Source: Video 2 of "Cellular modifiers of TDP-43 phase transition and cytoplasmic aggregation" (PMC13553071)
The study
The authors use chemical and genome-wide siRNA screens in human DLD1 cells to look for cellular processes that affect the phase behaviour of TDP-43. The cells carry a doxycycline-inducible, RNA-binding-defective TDP-43 mutant (2KQ, an acetylation mimic) tagged with the green fluorescent protein Clover. When induced, this protein forms spherical bodies, mostly nuclear, called anisosomes.

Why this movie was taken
It is part of the test of the nuclear export receptor XPO1. Anisosomes were induced first, then the cells were treated with the XPO1 inhibitor leptomycin B (200 nM) for about 5 h before live confocal imaging of z-sections. Green is Clover-TDP-43 2KQ; bright green spots are anisosomes. There is one panel and no untreated control in this file. Open green arrows were added by the authors to mark places of interest. The printed clock runs from 00:00 to 07:56, without units; it is probably min:s, as the methods state 30 min of imaging. No scale bar is visible.

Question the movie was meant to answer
How do preformed anisosomes behave over time when XPO1-mediated nuclear export is blocked?

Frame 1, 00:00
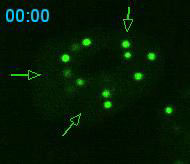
TDP-43 is a mostly nuclear RNA-binding protein that helps control splicing, and bound RNA normally helps keep it soluble. The 2KQ mutations mimic acetylation and weaken RNA binding, so the freed protein demixes from the nucleoplasm. Earlier work described the resulting anisosomes as liquid, anisotropic TDP-43 shells around an HSP70-family chaperone core, kept fluid by ATP-dependent chaperone activity (PMC12930980). XPO1 carries proteins with nuclear export signals, and some RNAs, out of the nucleus. Leptomycin B blocks its cargo-binding groove covalently. Other work finds that TDP-43 leaves the nucleus without XPO1, largely by passive diffusion (PMC5935713), so any effect here could be indirect, through retained XPO1 cargo or RNA. The test is whether preformed anisosomes stay separate, fuse, dissolve or harden.

After about 5 h of inhibitor, the protein is still strongly condensed: roughly ten compact, round bodies stand out against a dim surrounding pool. That pool is dilute but fills a large volume, so the dispersed Clover-TDP-43 may not be a small share of the total. Roundness fits surface tension, though shell and core are not resolved. The pool has a sharp oval edge, probably the nuclear outline, and encloses all bodies but one. The outlying body sits over a separate patch of pool, so probably in a second nucleus. Fainter bodies probably lie out of focus. Two pairs sit close together but remain distinct, one near an arrow. They are candidates for fusion, but a single frame cannot show whether they will merge.

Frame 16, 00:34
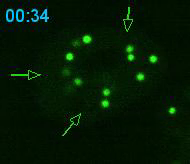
The anisosomes are jostling without merging or dissolving, so over this half-minute they behave as separate, mobile bodies. Bodies in different parts of the probable nucleus shift in different directions, which whole-cell drift alone cannot explain; thermal motion and chromatin movement probably contribute. The pair near the upper arrow first moves slightly apart, then closes until its bodies almost touch, yet both remain distinguishable. The lower pair pivots, keeping about the same spacing. Nearness therefore does not yet mean coalescence: liquid droplets must make contact and drain the material between them before their surfaces join, and chromatin or the TDP-43 shell may slow this. The upper body of the closing pair also dims, probably by moving out of focus, so the two may still be offset in depth.

Dim Clover-TDP-43 surrounds most bodies, with a darker central zone that could be a nucleolus. This pool does not visibly brighten, giving no sign of dissolution.

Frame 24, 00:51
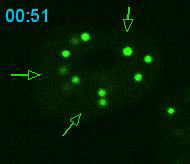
The two anisosomes near the upper arrow have very probably fused, the first coalescence in this movie. Where two nearly touching bodies lay, one larger, brighter, round body now sits close to the pair's former midpoint, allowing for the mostly shared drift of its neighbours. The partners were unequal: the product is roughly a fifth to a quarter wider than the larger one and nearly half wider than the smaller, about what pooling their two volumes would give. The neck stage falls within the 17 s gap, so stacking in depth or loss of one partner from focus cannot be fully excluded, but the enlargement favours fusion.

Relaxation to a sphere this quickly implies that Clover-TDP-43 can still flow and surface tension dominates; a hardened aggregate would probably have stayed a doublet. Any shells and chaperone cores must also have rearranged, though neither is resolved. The lower pair has drawn closer but remains separate. Without a control, these frames cannot attribute fusion to XPO1 inhibition.

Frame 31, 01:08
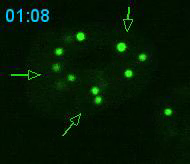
The merged anisosome stays single, round and larger than its neighbours 17 s later, which strengthens the case for fusion. Two bodies merely stacked in depth would probably have begun to slide apart, since anisosomes here keep shifting relative to one another. It looks relaxed, with no further rounding to follow.

The lower pair has not joined. Its bodies swivel around each other by about 14° at almost unchanged spacing, and both now look similarly sharp, so they probably lie at nearly the same depth. Close approach is evidently not enough: intervening chromatin or RNA, or the slow drainage and rearrangement of their surfaces, could be delaying contact.

Most bodies travel together, and the dim nuclear pool shifts the same way, so the nucleus itself is moving, with smaller individual displacements on top. The outlying body moves less and on a different course, as expected if it belongs to another cell. One body at the nuclear flank brightens while a neighbour dims, more likely changes in depth than Clover-TDP-43 exchange.

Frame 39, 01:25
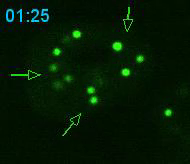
The anisosomes are in a quiet phase: none fuses, splits or dissolves over these 17 s. The merged anisosome stays round and keeps its larger size, so fusion looks stable.

The lower pair is informative because its two bodies now travel together, with almost unchanged spacing and little further swivel, and a narrow dark gap still separates them. Most of that motion is shared with the other anisosomes and so probably belongs to the nucleus; the outlying body barely moves, again fitting a different cell. Staying so close without joining suggests that a barrier, perhaps trapped chromatin or the TDP-43 shells, delays contact, or that the pair is held in the same chromatin pocket.

Elsewhere, the two bodies below the merged one draw about a tenth closer. Near the left flank, one anisosome dims while a faint neighbour brightens slightly. Opposite changes side by side could mean Clover-TDP-43 transfer by ripening, but shifts in depth are likelier, since neither body clearly changes size.

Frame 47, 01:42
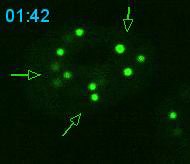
The anisosomes are still mobile without exchanging visible material: none fuses, splits or dissolves. The lower pair, so far a candidate for fusion, moves very slightly apart, its centre-to-centre spacing widening by only about 5%, for the second interval running. Its bodies had therefore probably not adhered or begun to form a neck, and their long proximity looks more like loose confinement, perhaps in a shared chromatin pocket.

Relative positions shift more than in the last interval. The merged anisosome, still round and large, comes about a tenth closer to its two neighbours and to the lower pair, whereas bodies across the darker zone keep their distance from it. So one part of the nucleus gathers rather than the whole group, which suggests local chromatin movement or slight deformation more than rotation. The outlying body moves farthest and on its own course, further evidence for a separate cell.

At the left flank, one body brightens while the neighbour above it dims and the two draw about a fifth closer. Movement in depth explains this better than Clover-TDP-43 transfer, as neither clearly changes size.

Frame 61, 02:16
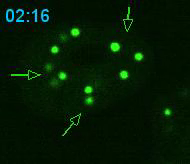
The anisosomes are spreading apart rather than coalescing: none fuses, splits or dissolves. The merged anisosome and its two nearest neighbours reverse their recent approach, their mutual distances widening by about a tenth to a quarter. Closeness at this range is therefore transient, and nothing appears to pull the bodies together until they touch. The lower pair sinks away from the upper group but keeps its spacing, swiveling slightly; its lower partner dims, probably leaving focus. Slight nuclear flattening or rotation, plus local chromatin movement, could produce this spread.

At the left flank, the anisosome by the arrow brightens and draws about 15% closer to its faint lower neighbour, without touching. The faint body above it also brightens slightly rather than fading, which favours refocusing over the Clover-TDP-43 transfer considered earlier.

The outlying body now follows the group's general course, so some motion credited to the nucleus is probably sample drift, although another cell remains likely.

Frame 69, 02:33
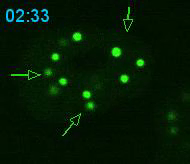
The anisosomes remain separate and condensed; what moves most is probably the nucleus carrying them. The main group shifts together by roughly half an anisosome diameter, while smaller individual displacements continue on top. The merged anisosome stays large and round, so the fused state remains stable.

The lower pair swivels by about 14° at nearly constant spacing, a loosely tethered motion that fits bodies sharing a chromatin pocket better than bodies stuck together. At the left flank, the anisosome and its faint lower neighbour move apart by about a fifth, undoing their recent approach, so that too was transient.

In the probable second cell, the outlying anisosome dims sharply while a very faint body beside it becomes clearer. The second body was already present, which argues against fission. Both keep nearly the same spacing and move together on a different course from the main group, so this cell has probably tilted or shifted in depth; dissolution or Clover-TDP-43 transfer is less likely within 17 s.

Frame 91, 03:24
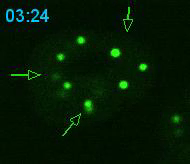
The lower pair of anisosomes finally closes up, but it has not clearly fused. Its centre spacing halves to about two-thirds of a body diameter. Most of this closing comes in the first 17 s, with the partners then overlapping as a doublet. The doublet goes on shortening, from almost twice as long as wide to about one and a half times. The upper pair became one sphere within 17 s, so this course is slower. It could be coalescence already under way in material that flows slowly, contact with coalescence held up by trapped chromatin or the TDP-43 shells, or partial stacking in depth. The lower partner's dimness keeps stacking plausible, and a neck is not resolved. The near-constant spacing I read as tethering was evidently only temporary.

The left-flank anisosomes fade together while shifting inward, and the merged body's two neighbours spread outward by nearly a fifth. Nuclear tilt or rotation explains this better than selective dissolution.

In the probable second cell, the dimmed anisosome recovers as its partner fades, strengthening the case for movement through focus.

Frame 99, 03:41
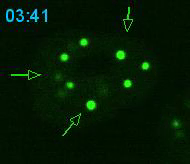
The lower pair of anisosomes has very probably fused, the second coalescence in this movie. The overlapping doublet has become one bright, round body, roughly a fifth wider than its brighter partner was, lying near where the pair should be after allowing for the shared nuclear drift. That is about the size the two volumes would give together. Loss of the dim partner from focus would not explain the enlargement, so the stacking I kept open is now less likely, though exact overlap in depth cannot be excluded until the body stays single.

The partners overlapped for at least half a minute, shortening all the while, before this last step to a sphere. The timing therefore does not show which step was slow: making contact, through draining trapped nucleoplasm or chromatin or opening the TDP-43 shells, or the flow of Clover-TDP-43 once the bodies had joined. Either way the material still flows, so anisosomes in both regions remain fluid under leptomycin B.

The first merged body moves about a tenth closer to its two neighbours, partly reversing their spread. In the probable second cell, the outlying body fades again and approaches its partner by about a fifth, without joining.

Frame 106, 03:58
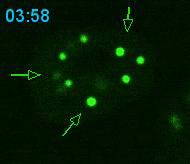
The second merged anisosome remains one bright, round body of unchanged size, with no doublet reappearing, so the overlap in depth I left open is now less likely and fusion more secure. As with the first, the product looks relaxed, as expected if Clover-TDP-43 can still flow.

The first merged body's upper neighbour comes nearly a fifth closer to it, moving further than the shared drift of the group. That points to local chromatin movement or deformation of the nucleus, but a clear gap remains and earlier approaches like this reversed.

In the probable second cell, the outlying anisosome and its faint partner draw about a third closer and now blur into one dim, elongated patch. This could be the start of contact, but two out-of-focus bodies overlapping in projection would look the same. Their low signal cannot show a neck, so I would not call it fusion. The topmost anisosome also dims without visible release of Clover-TDP-43 around it, more likely a shift in depth than dissolution.

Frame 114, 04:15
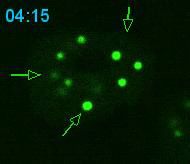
The anisosomes in the probable second cell had not fused: the dim, elongated patch resolves into two separate bodies, a faint one and a clearer, sharper one, about half again farther apart. That settles what I left open last time: the patch was close approach or overlap in projection, since a joined, liquid doublet should have rounded up as both products in the main cell did. The change in sharpness again points to tilt or movement through focus.

In the main cell nothing fuses, splits or dissolves, and both merged anisosomes stay single and round. The second has now kept its larger size for about half a minute, making fusion there hard to doubt.

The nucleus probably deforms or tilts slightly: both merged bodies and the first one's neighbours move together by over half a body diameter, while left-flank bodies move much less. The first merged body's upper neighbour moves nearly a tenth away, so that approach too is reversing. One left-flank anisosome dims while its faint lower neighbour becomes slightly clearer, as depth shifts would produce.

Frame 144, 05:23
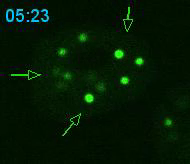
The anisosomes stay separate, fluid-looking bodies over this minute: none visibly fuses, splits or dissolves. Both merged bodies remain single and round; the second looks very slightly smaller at the end, more likely from a shift in depth than from Clover-TDP-43 loss.

The most directed change is at the left flank, where the anisosome and the faint body above it draw about a quarter closer, leaving a clear gap. The lower part of the main group, including the second merged body, also moves toward the upper part, shortening the distance between the two merged bodies by about 8%. Nuclear tilt or deformation could do this, with local chromatin movement adding to it. The first merged body and its upper neighbour swivel, come closest about 50 s in, then ease apart, another approach without contact.

Two faint bodies near the nuclear centre become more visible, one hardly detectable before. Movement toward focus is likelier than new condensation, since left-flank bodies brighten and dim over the same minute and end fainter.

In the probable second cell, the paired anisosomes exchange prominence, the formerly fainter one ending sharp. This reverses the previous difference, and both dimmed together beforehand, which favours focus over one-way ripening.

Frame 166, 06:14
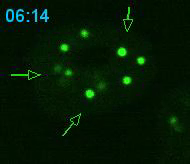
The anisosomes remain condensed and mobile but do not coalesce further: none visibly fuses, splits or dissolves over these 51 s. Both merged bodies stay single and round. The first comes about 5% closer to its upper neighbour while moving slightly away from its lower one, so local displacement continues without contact.

The clearest change is in the probable second cell, where the paired anisosomes hold their spacing for the first 17 s and then approach, ending nearly two-fifths closer. Their prominence switches midway and then back. That alternation fits focus changes better than one-way transfer of Clover-TDP-43. They still look like two bodies, and their earlier close approach reversed, so this is at most a candidate for fusion.

In the main cell, upper-left and left-flank anisosomes sharpen while the faintest central body fades again. Slight nuclear tilt explains both, supporting the view that its earlier appearance was movement in depth rather than new condensation. The surrounding pool stays dim, with no sign of released Clover-TDP-43.

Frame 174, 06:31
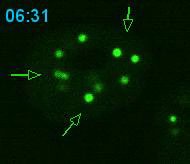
Two left-flank anisosomes beside the arrow have probably come into contact. Their spacing falls by about a third to less than a body diameter, and they now form an overlapping doublet. The upper partner has brightened to match the other, so both probably lie at nearly the same depth, making mere stacking less likely. Two lobes remain, so coalescence is not complete. The lower pair passed through a similar doublet before rounding up, but no neck is resolved here.

The main nucleus probably rotates slightly as it drifts: left-side anisosomes move down while the first merged body's upper neighbour moves up. Rotation alone would preserve spacing, so local chromatin movement or tilt probably helped bring the doublet together. Both merged bodies stay round; the first one's lower neighbour dims, probably leaving focus.

In the probable second cell, the paired anisosomes separate by about half again, so that fusion candidate was another transient approach or overlap in projection.

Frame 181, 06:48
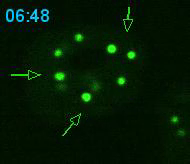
The left-flank anisosomes have very probably fused, the third coalescence in this movie. The two-lobed doublet has contracted within 17 s into one bright body with no visible notch. It is still about a quarter longer than wide, along the former doublet's axis, so this time Clover-TDP-43 seems to be caught in the last stage of rounding up, as surface tension pulls the joined material toward a sphere. A stiff aggregate would probably have kept its two lobes. The brightening exceeds what pooling alone should give, so the body has probably also moved into focus, and residual overlap in depth cannot yet be excluded. Its faint lower neighbour is now about a fifth closer but remains separate.

Both earlier products stay round. The first one's lower neighbour moves nearly a fifth away and sharpens, supporting depth movement rather than dissolution as the cause of its earlier dimming. In the probable second cell, the pair separates by another tenth.

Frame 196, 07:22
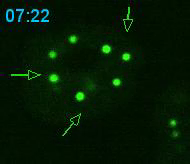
The third fusion product finishes rounding up, as expected if surface tension is pulling fluid Clover-TDP-43 into a sphere. The left-flank body, about a quarter longer than wide at first, is already nearly as round as its neighbours after 17 s and stays so at 34 s, with no second lobe reappearing. That makes the overlap in depth I left open less likely. From two-lobed doublet to near-sphere this pair took 17–34 s. The first pair went from separate bodies to a sphere within 17 s, while the second stayed elongated for at least 34 s, so the three differ, though sampling and focus prevent a firm comparison.

Its faint lower neighbour fades almost completely in the last 17 s. The product does not enlarge, so that body more likely left focus than merged into it.

Both earlier products stay round while the main group drifts together by over half a body diameter, probably with the nucleus. In the probable second cell, the pair closes by about a fifth, mostly late, but remains two bodies; its earlier approaches reversed.

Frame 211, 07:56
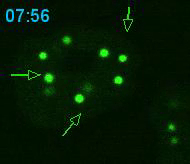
The anisosomes end the movie condensed and still mobile, with no further fusion, splitting or dissolution. The left-flank product stays single and nearly round, and its faint lower neighbour reappears beside it. That shows the neighbour had left focus, as I suspected, rather than merged.

The three bodies on the nuclear side near the upper arrow gather closer, their spacings shrinking by about 10–20%, while the upper-left bodies move outward. Nuclear deformation or tilt with local chromatin movement probably causes this, since simple drift would preserve spacing. The topmost body dims late without visible release of Clover-TDP-43, probably by shifting depth. In the probable second cell, the pair separates by about a fifth and alternates in prominence again, so its latest approach also reversed.

Over nearly eight clock minutes, three pairs very probably coalesced into round bodies while many approaches failed. After about 5 h of leptomycin B, preformed anisosomes thus persist and remain fluid enough to fuse. Coming close is clearly not sufficient, but whether contact or flow limits a given fusion varies or is unresolved here. Without an untreated control, this movie cannot show whether blocking XPO1 promotes fusion.

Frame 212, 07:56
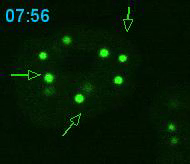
The anisosomes show no change here because the clock still reads 07:56: this is the last time point held on screen, with no biological time passing. Their stillness therefore does not mean that Clover-TDP-43 has hardened or that the bodies have been immobilised, since they shifted in every earlier interval. The three fusion products remain single and round, and the dim bodies beside two of them remain separate, but this adds no independent evidence that either state is stable. The conclusions from the previous note stand unchanged.

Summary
TDP-43 that cannot bind RNA demixes from the nucleoplasm. Here Clover-TDP-43 2KQ stays concentrated in round anisosomes, while a dilute pool, steady throughout, fills the rest of the nucleus. After about 5 h of leptomycin B, these bodies jostle, probably through thermal and chromatin motion, while the nucleus carrying them drifts and perhaps tilts. Most approaches reverse, but three pairs in the main cell very probably coalesce. The upper pair becomes one larger sphere between 00:34 and 00:51. The lower pair stays close but separate for about two and a half minutes, overlaps as a doublet from 02:50, shortens, and is round at 03:41. The left-flank pair closes gradually, forms a doublet at 06:31, is a single elongated body at 06:48 and is nearly round by 07:05. All three products persist to 07:56, at about the size expected from pooling two volumes. No body visibly splits or dissolves; brightness changes mostly fit movement through focus. Rounding after contact implies that surface tension acts on material that can still flow. In the probable second cell, the pair approaches repeatedly without fusing.

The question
Partly answered. With XPO1 inhibited, preformed anisosomes persist, move and remain fluid enough to fuse: three pairs become larger round bodies within eight clock minutes (probably min:s). The left-flank event is clearest, from doublet (06:31) to single body (06:48) to nearly round (07:05). Frames 00:34–00:51 and 02:50–03:41 show the others, less directly because the first neck stage was missed and the second doublet had one dim partner. The authors' three arrows lie near these sites. Without an untreated control, the movie cannot show whether XPO1 inhibition promotes fusion, and one main cell cannot give a rate. The paper's PlaB movie also shows three coalescences in one cell, within about four minutes, so fusion is not peculiar to XPO1 inhibition; but that cell is drug-treated too. Neither movie shows how its inhibitor acts.

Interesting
First, closeness does not by itself bring fusion. The lower pair stayed about one and a half body diameters apart, centre to centre, for two and a half minutes before overlapping. Chromatin could be the barrier: simulations of nucleoli find that the chromatin network hinders coalescence (PMC8613291). RNA or the TDP-43 shell could also contribute. Confidence is moderate; fast 3D imaging with labelled chromatin, with and without chromatin decompaction, would test it.

Second, rounding time seems to differ between pairs: under 17 s for the upper pair, about 17–34 s for the left-flank pair, and at least 34 s of gradual shortening for the lower one. Two pairs in the PlaB movie also shorten gradually over roughly 35–50 s. Different size, viscosity, surface tension or chaperone cores could explain this, but so could overlap in depth before contact. Confidence is low, given the sampling and focus changes. Subsecond imaging of many fusions, with FRAP and HSP70 labelling or inhibition, would test it.

Third, a zone as dark as the background lies off-centre in the main nucleus, and no anisosome visibly enters it. It is probably a nucleolus that excludes Clover-TDP-43. It does not seem to organise the fusions: the first happens about a body diameter from its edge, the third about two away and the second about four. Confidence is moderate that it excludes anisosomes and low that it steers them; a nucleolar marker and 3D tracking would test both.

